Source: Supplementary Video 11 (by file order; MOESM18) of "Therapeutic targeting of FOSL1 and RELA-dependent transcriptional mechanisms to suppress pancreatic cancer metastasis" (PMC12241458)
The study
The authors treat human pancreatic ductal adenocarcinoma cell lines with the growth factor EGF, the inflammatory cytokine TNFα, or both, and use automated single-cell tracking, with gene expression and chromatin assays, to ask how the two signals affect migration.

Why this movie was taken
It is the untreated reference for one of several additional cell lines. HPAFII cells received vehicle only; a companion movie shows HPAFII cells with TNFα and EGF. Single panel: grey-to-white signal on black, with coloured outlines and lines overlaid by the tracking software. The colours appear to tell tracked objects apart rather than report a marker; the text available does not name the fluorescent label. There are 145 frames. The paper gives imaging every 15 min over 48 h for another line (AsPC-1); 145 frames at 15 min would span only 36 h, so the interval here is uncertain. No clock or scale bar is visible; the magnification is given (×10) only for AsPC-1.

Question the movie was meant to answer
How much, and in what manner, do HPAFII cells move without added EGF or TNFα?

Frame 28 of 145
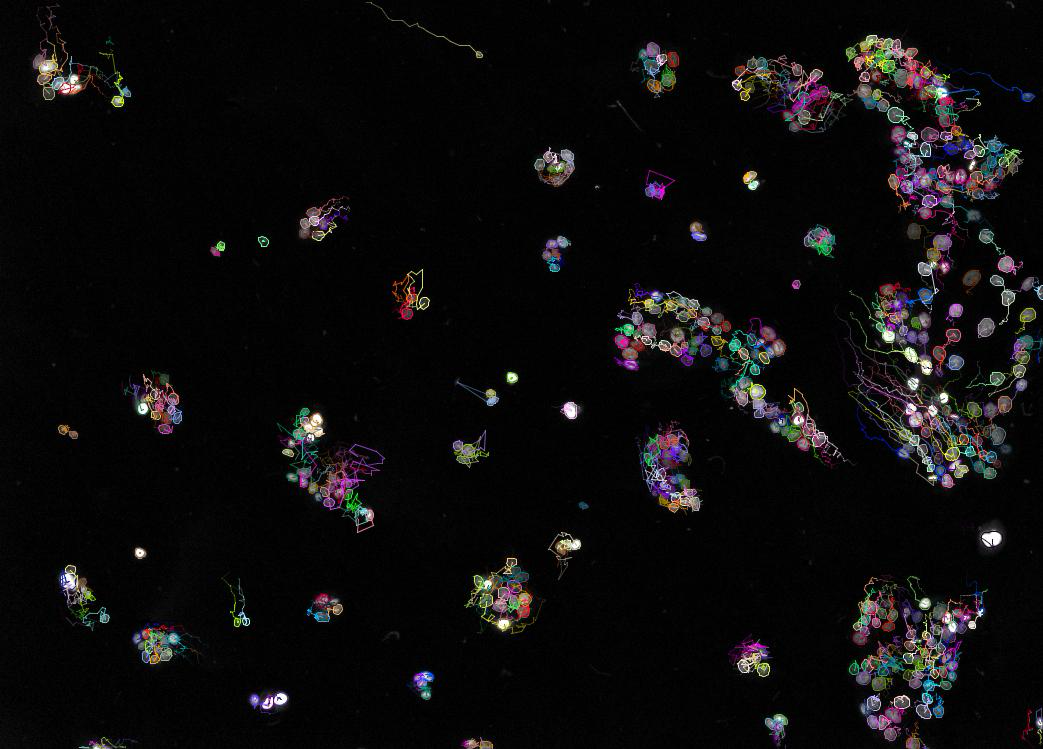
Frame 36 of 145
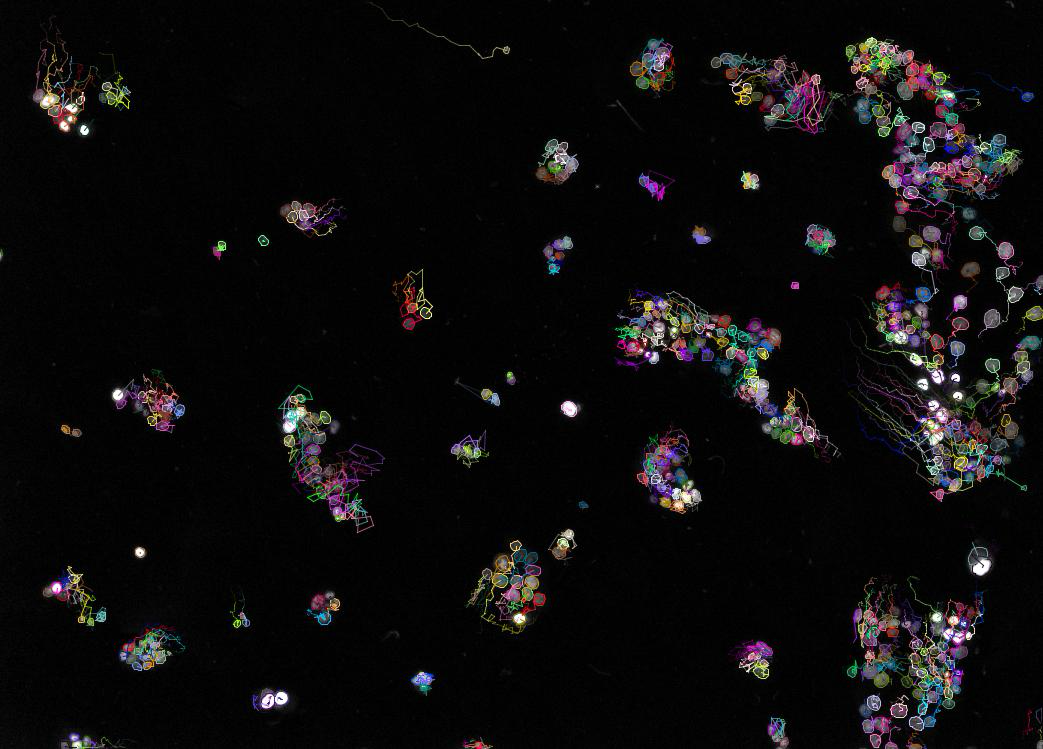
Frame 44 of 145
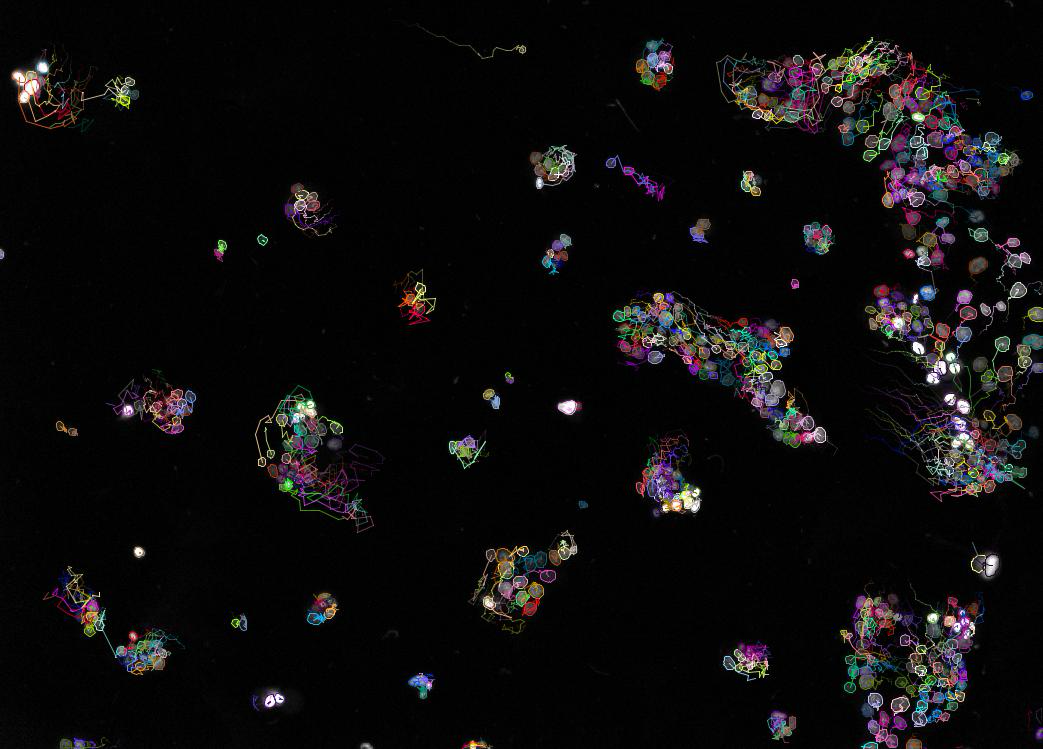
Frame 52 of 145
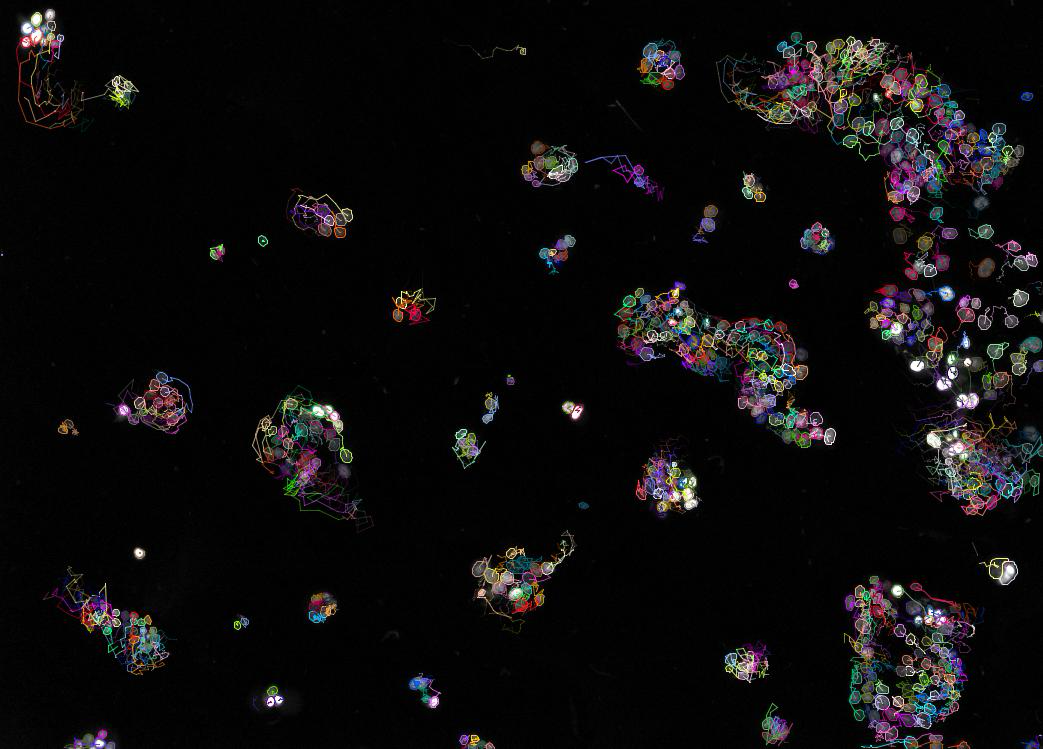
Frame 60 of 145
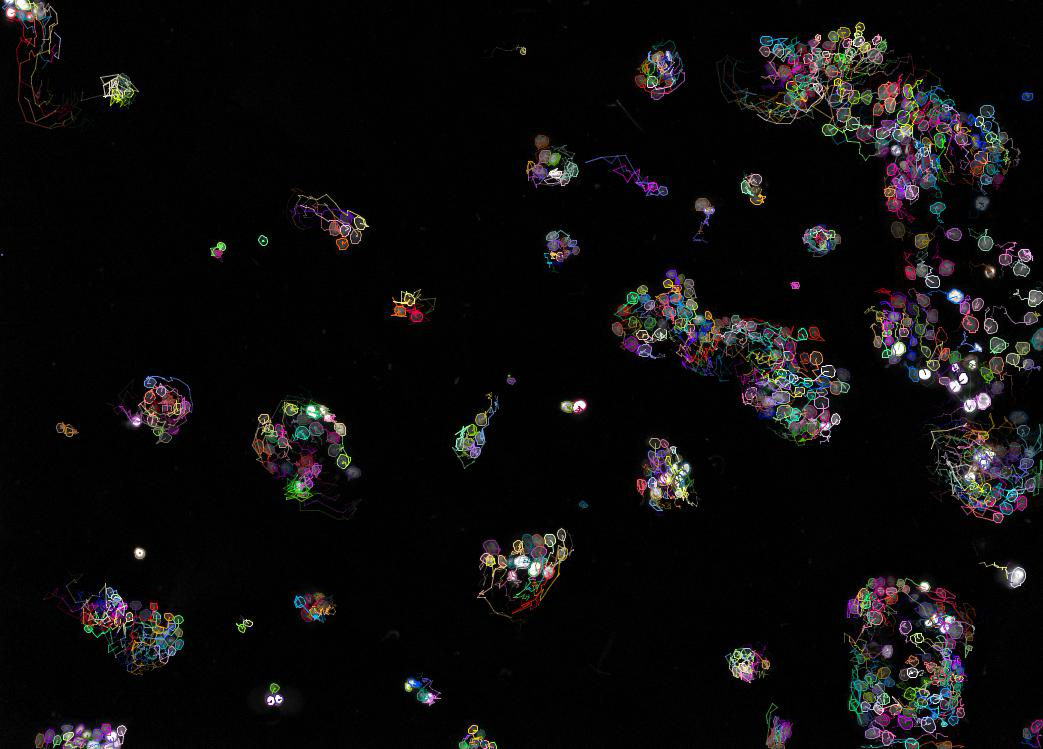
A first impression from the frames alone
Nuclear brightness tracks local mechanical state: rows of bright, compact nuclei appear at retracting edges and can dim on respreading. Seen: bright nuclei line the withdrawing margin of the streaming patch for many frames, with a diffuse halo around frames 66 to 83. A similar row appears behind the arch's upper edge around frames 75 to 91. Nuclei in the island below the chain brighten while it compacts (about frame 69) and dim when it spreads (about frame 115). Inference: cells at contractile edges become crowded, tall or rounded, so nuclear signal is stacked along the optical axis or chromatin is compacted. The halo favours height above the focal plane. Reversibility argues against death for those islands. If this holds, nuclear intensity could serve as a label-free readout of edge tension in this kind of movie.

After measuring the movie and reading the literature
Few nuclei brighten as cell-island edges retract
In a pancreatic cancer cell culture, 15 of 68 dim nuclei at fast-retracting island edges became over 1.5 times brighter within ten frames, against 65 of 720 at other edges, but most bright nuclei were already bright, so brightness is a poor gauge of tension.

What could not be tested comes first. The movie is display-clipped and overdrawn, with no height, actin, myosin or death marker, so no cause can be shown. The island-level test of compaction and respreading failed technically. Outside HPAFII nothing was measured.

The first reader proposed that nuclear brightness follows mechanical state, rising at retracting edges and falling on respreading. Some nuclei do brighten. At the arched chain, frames 66-82, several neighbours keep their outline colour while turning from dim to nearly white. This is by eye; only 1 of 5 seeds, chosen because bright, gave a clean trace, from 102 to 238 grey levels by frame 78. A similar group brightens in the island below at frames 30-44.

Counted over the movie, 15/68 dim nuclei at fast-retracting edges rose more than 1.5-fold in ten frames, versus 65/720 at other edges. With TNFa+EGF the counts were 26/146 versus 92/858. These cut-offs were exploratory, and the second movie's interval nearly reaches zero.

Much speaks against the general rule. Retraction speed explains little, rho 0.07, and position-only tracking found nothing. Of 80 edge brighteners, 65 were not at fast-retracting edges, and half of the 22 strongest moved outward. Dimming ran the wrong way: 3/88 bright nuclei dimmed at advancing edges, 12/112 at retracting ones. In the TNFa+EGF movie brightening followed speed more than inward motion. Crowding predicted nothing and bright nuclei were not smaller.

Most bright nuclei were simply bright already: 82% of 299 overall, 36 of 40 at fast-retracting edges, and several in the streaming patch by frame 20. As dye was added overnight beforehand, I infer uneven loading or less dilution in cells that divide less.

For the minority that brighten, rounding or lifting of edge cells is my leading guess, at about one in three. Published epifluorescence work on single stem cells links less spreading to taller nuclei. But height alone should not raise summed signal, which roughly doubled; spill-over, extra dye binding, early death or tracking swaps remain open.

The paper, in the text searched and in Supplementary Fig. S2f, gives tracks and speeds only; its other figures were not opened. Nuclear brightness should not be used as a tension gauge here. Raw images, z-stacks, a histone label and a membrane-integrity marker would settle it.

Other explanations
Chances for the minority of brighteners, except 1.
1. Only sorting of persistently bright cells, no real brightening (~20%). For: persistence. Against: colour-matched nuclei at the arch by eye, one clean trace.
2. Dying or permeable cells taking up or binding more dye (~15%). For: summed signal rises. Against: the arch cells viewed neither fragment nor shrink and move with the group. No death marker.
3. More dye binding or retention in living cells (~15%). For: summed signal. Nothing tests it.
4. Mitosis or DNA content (~5%). Against: the one clean nucleus stayed above 220 from frame 78 to 98, too long for mitosis at 15 min per frame.
5. Overlapping nuclei, focus or spill-over (~15%). For: haloes in the crowded island. Against: well-separated arch nuclei.
6. Tracker swaps or threshold choice behind the pooled excess (~30%, overlapping the others). For: position-only tracking found nothing; merged seed paths; matching colour is only the tracker's own identity. Against: similar direction in the second HPAFII movie.
7. Chromatin compaction: not separable without volume; area does not fall.

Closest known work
Nearest opened: PMC5507932 (passages). In human mesenchymal stem cells, epifluorescence intensity profiles give nuclear height; well-spread cells have flatter nuclei, and chromatin condensation is linked to the cytoskeleton. Same: nuclear fluorescence read as a sign of cell spreading. Differs: single cells, no retracting group edge, no time course. Left as new: only the modest excess of brightening at fast-retracting island edges, in two HPAFII movies, cause unknown. 
Search results only, not opened: PMC11574006 (chromatin compaction in confined migration); PMC5962532 (SiR-Hoechst causes DNA damage response and G2 arrest; the methods do not say the dye here is related). Five searches' worth of titles and abstracts at most (four run) found no direct match.

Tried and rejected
First detection kept tracker trails as false dim nuclei and biased edge statistics; replaced. Mask-based retraction measures gave only weak links: past vacated r=0.09, future vacated -0.05 at edges. Position-only tracking was null, then outline-colour-aided tracking was used; the positive count comes from this later choice. Island-level analysis failed. Four of five arch seed traces were rejected for merged paths, loss or lack of a clean dim start, and half-maximum areas of seeds were contaminated. Global gain rejected as the sole cause because nearby dim nuclei stay dim.

